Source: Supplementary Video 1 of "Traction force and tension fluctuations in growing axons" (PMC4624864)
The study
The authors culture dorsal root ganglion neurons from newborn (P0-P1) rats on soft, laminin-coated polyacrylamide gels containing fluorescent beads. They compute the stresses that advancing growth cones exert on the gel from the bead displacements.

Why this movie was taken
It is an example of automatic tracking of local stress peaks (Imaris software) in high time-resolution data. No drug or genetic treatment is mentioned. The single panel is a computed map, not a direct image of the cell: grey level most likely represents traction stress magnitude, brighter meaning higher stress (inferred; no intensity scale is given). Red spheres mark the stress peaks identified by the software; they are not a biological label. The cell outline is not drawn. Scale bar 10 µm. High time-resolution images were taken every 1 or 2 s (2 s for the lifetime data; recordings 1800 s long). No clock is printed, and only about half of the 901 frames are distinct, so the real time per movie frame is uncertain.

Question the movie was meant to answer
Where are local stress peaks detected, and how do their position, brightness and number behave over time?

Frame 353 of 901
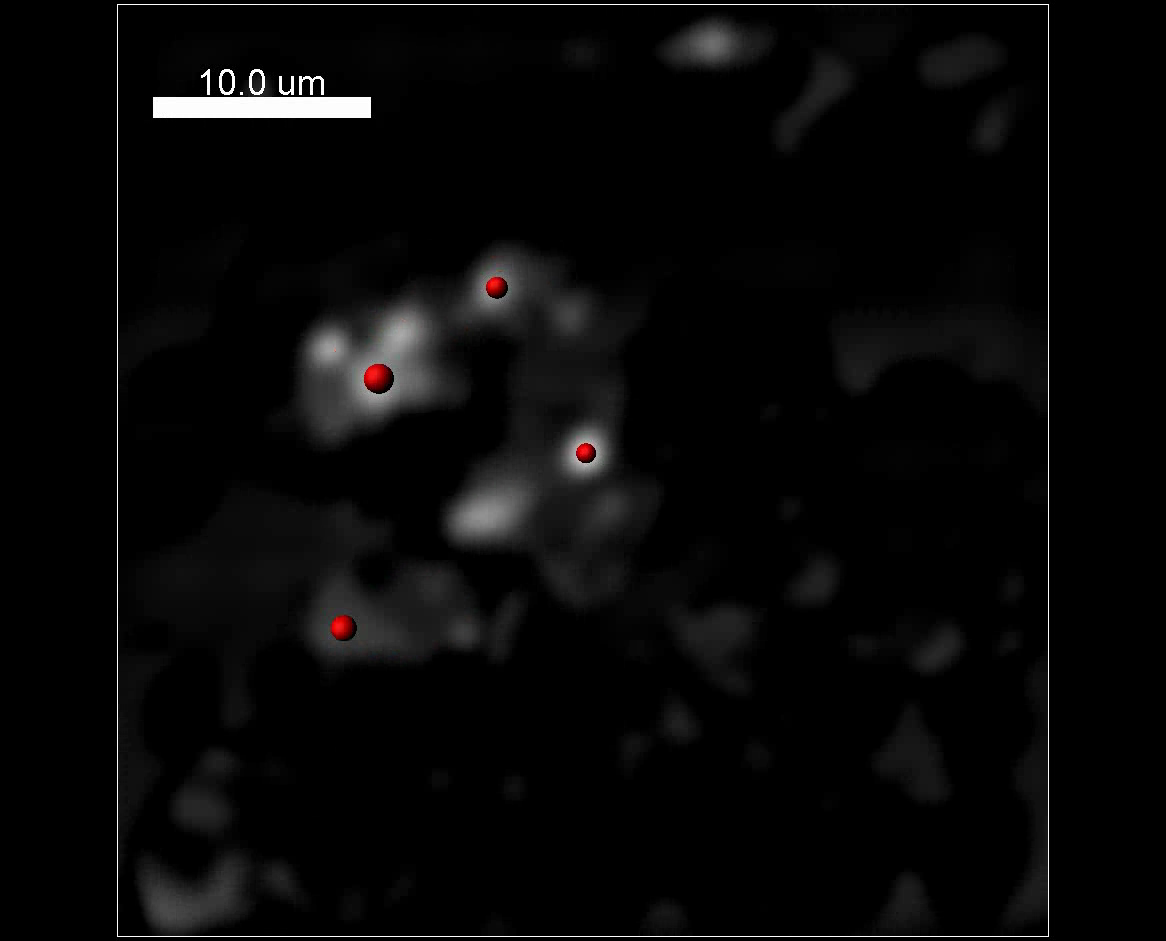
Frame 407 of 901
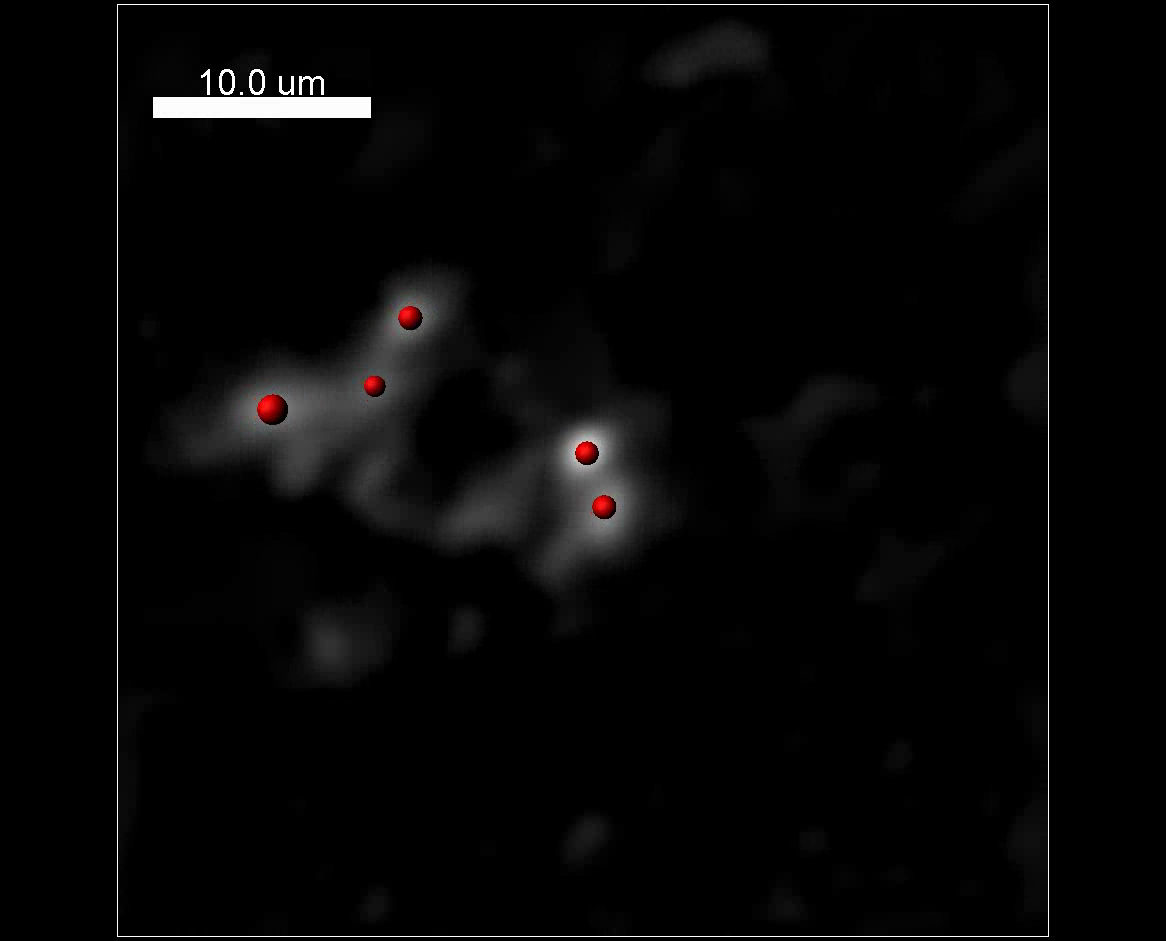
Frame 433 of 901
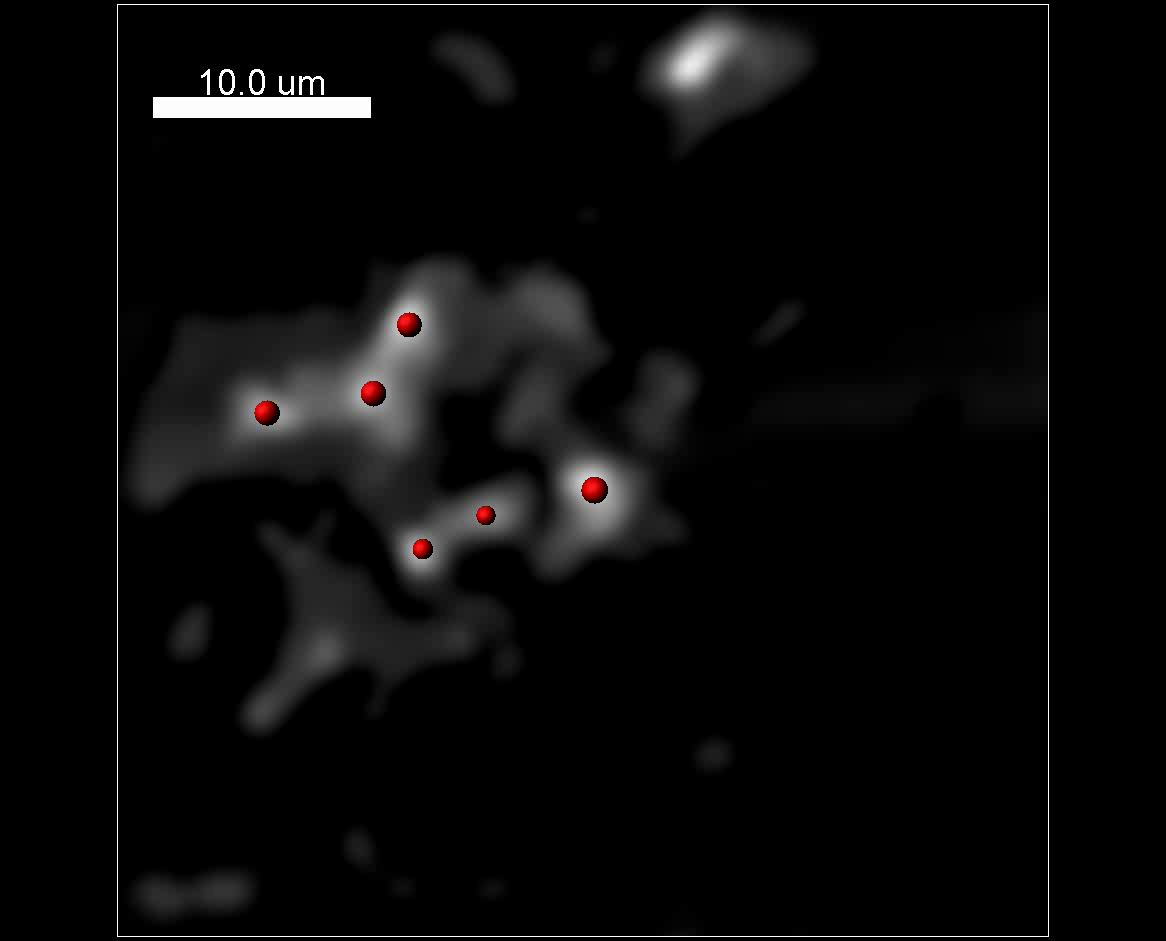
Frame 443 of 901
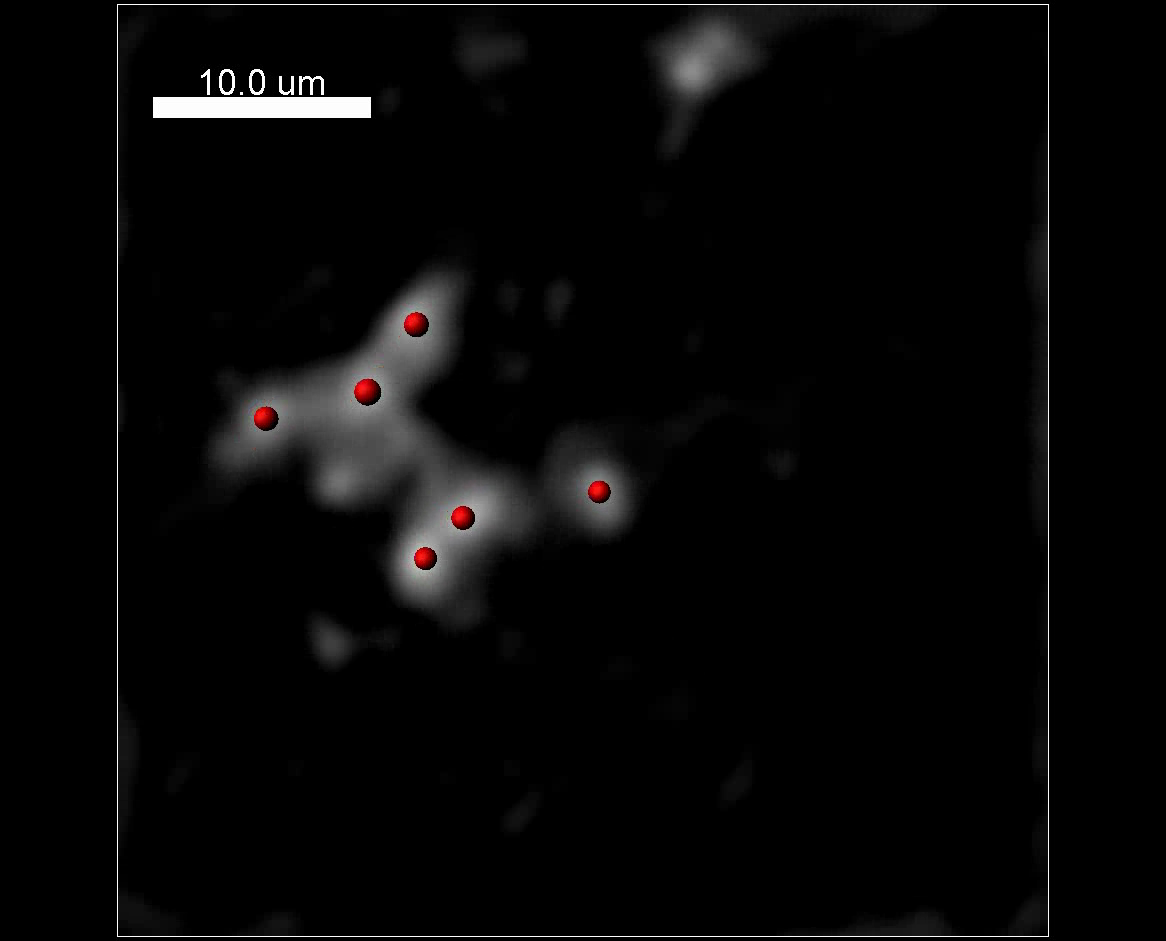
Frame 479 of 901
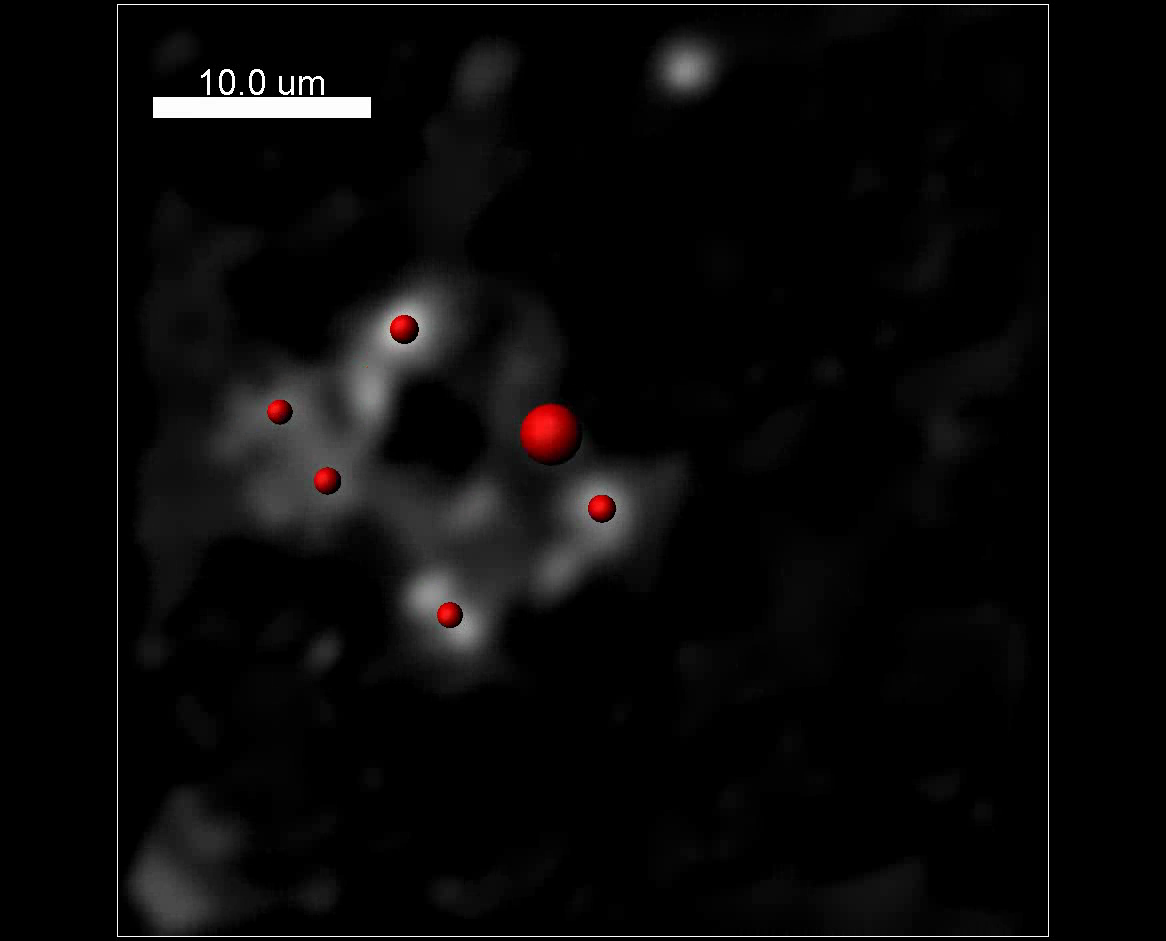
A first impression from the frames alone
The distant traction signal relocates in discrete steps, in the same sideways direction as the growth cone's marked pull. Seen: the notes treat this signal as one patch holding position, but comparing the sheets shows at least three successive stations at the same edge. The first is held at about 353-501, the second at about 539-669, and the third appears by 695 and lasts to 901. By eye, each lies roughly 5 µm from the last, with little drift between jumps, and each step goes toward the side where the marked front is also moving. At 695 old and new foci coexist. A second focus farther inside the map (673-695) is replaced by 721 by one about 2 µm away. Established: adhesions are generally fixed while loaded, so a structure shifting over them should move its traction in steps. Inference: this may be a proximal part of the same growth cone or its axon swinging sideways by releasing and re-forming attachments, so steering would involve re-anchoring behind the front. Alternatives are a separate neurite, or sources outside the map that are cut off by its edge.

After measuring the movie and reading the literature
Pulling spots behind a nerve tip hop sideways
In a map of how hard one growing nerve tip pulls on its gel, an unmarked pulling spot at the map edge twice switched to a new place about 5 µm away, but the movie cannot show whether it belongs to the same nerve fibre.

What cannot be tested comes first. The movie has no cell outline, force direction or wider field, so whose pulling this is, and why it moves, stay open. Timing tests against the front, which could have supported a steering link, came out negative.

What is seen, in one cell: the stress map has a second active zone at its top edge, almost never red-marked. Nothing bright occupies it before frame 343. A focus then sits at x = 27-26 µm until 525, a second at 21.0 µm until about 690, and a third at 16.4 µm from 687 to the end. The two large steps, 5.3 and 4.6 µm, both go left. Each is a hand-over, within about 30 and 20 frames. Control patches never exceed 40 grey levels; these sites reach 108-195.

Some of the claim fails. The first station shifts 1.7 µm. At 695 the old edge focus is nearly gone; the bright companion is an inner one. That inner focus goes from (21.1,7.2) to (22.5,5.8) and back, a reversal rather than a sideways step. The front moves left during the first and third stations but not the second.

Holding still and switching is not special to this zone. Net displacement is under 0.6 µm in 9 of 11 top tracks and 24 of 30 marked tracks, though fewer (4 of 9, 14 of 24) with the loosest linking. Top-focus x positions also cluster at the 0.75 µm calculation grid (p = 0.005), so part of the stillness may be computational; the 5 µm steps cannot be. The paper already reports fluctuating and long-lived stress peaks and attributes fluctuations to adhesion turnover. That is the most ordinary cause, but here it is inference.

Same-axon re-anchoring has some support: a shared overall direction, and a faint strand to the central patch. Against it, none of six timing comparisons was significant (p 0.51-0.87). A separate process entering from the top is about as plausible, although foci lay at similar depths early in the movie too, and the authors chose single growth cones. The edge may set the constant 1.9 µm depth of the edge foci, not that of the inner ones.

The other movie has no stress map. All figures were opened; none shows this zone. Two likely precedents were unavailable. What remains new is a two-step, single-cell example. Cell images and traction vectors would settle ownership.

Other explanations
1. Same axon re-anchors sideways as part of steering (about 0.15 as a causal link; same cell about 0.45). For: 2 of 2 edge steps go the way of the front's overall leftward drift; a faint strand joins the foci to the central patch at 683-699; marked and unmarked stress lay near the E site early in the movie (y about 7-11 µm, frames 1-135). Against: no timing link in any of six tests (p 0.51-0.87); the front did not move left during station B; E-F-E reverses.

2. Separate process entering at the top (about 0.35). For: no bright top-edge focus before 343, then foci at y 7.2 from 649 and about 10 at 741-771; C-D-E form a line or arc; authors left it unmarked. Against: deeper foci existed early too (frames 1-41 and 105-135), so inward progression is not clean; Methods say single growth cones were chosen.

3. Sources beyond the field, displaced by the margin (about 0.15 for edge foci). For: near-constant y of about 1.9 µm. Against: D, E and F lie 4.6-7.3 µm inside; other edges rarely exceed 100.

4. Pinning to the 0.75 µm grid. Supported for the top foci in x (R 0.75, p=0.005), not in y (p=0.17). It can hide small drift but cannot make 5 µm steps. Effects of the median reference image were not testable.

5. Noise (under 0.05). Controls never exceed 40. Brightness may be rescaled per frame, so levels are relative.

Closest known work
Nearest: PMC4624864 (source, opened). Same movie; reports local stress peaks, lifetimes, and long-lived sites that translate. What is left as new: in this one recording, an unmarked edge zone that relocated in two steps of about 5 µm, and an inner site used again after about 36 frames.

- PMC5478281 (opened, passages): axon shafts shift laterally under tension, with axon-substrate adhesion in the force balance. Differs: axon-axon zippering; no traction maps or stepwise anchoring in the passages read.
- PMC4584967 (opened, passages): review of growth-cone traction and axon contractility. Differs: nothing on stepping foci behind the front in the passages read.
- PMC3274825 (Koch 2012) and PMC4601092: tried, not in the open collection; earlier reporting there cannot be excluded.
- Search results only, not opened: PMC11142150, PMC4493769, PMC12494029.

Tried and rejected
- Timing link between top onsets and front births or deaths: none (p 0.87, 0.54; 0.51, 0.57, 0.78, 0.52). Weak tests: few onsets, dense front events.
- Front and edge zone always moving the same way: rejected for station B.
- Noise: rejected by control patches.
- Whole-map drift: rejected; C, D and E stay while others switch.
- Repeated frames: none among the every-second frames decoded.
- Grid pinning as cause of the 5 µm steps: rejected on size, but it limits 'no drift'.
- Fixity independent of linking distance: not upheld at 2.5 µm.
- Shared brightness fluctuation: C, D and E r -0.04 to 0.29.
- First kymograph run failed on memory, redone.
- Correction: an earlier draft said 19 marked tracks; the count is 30.

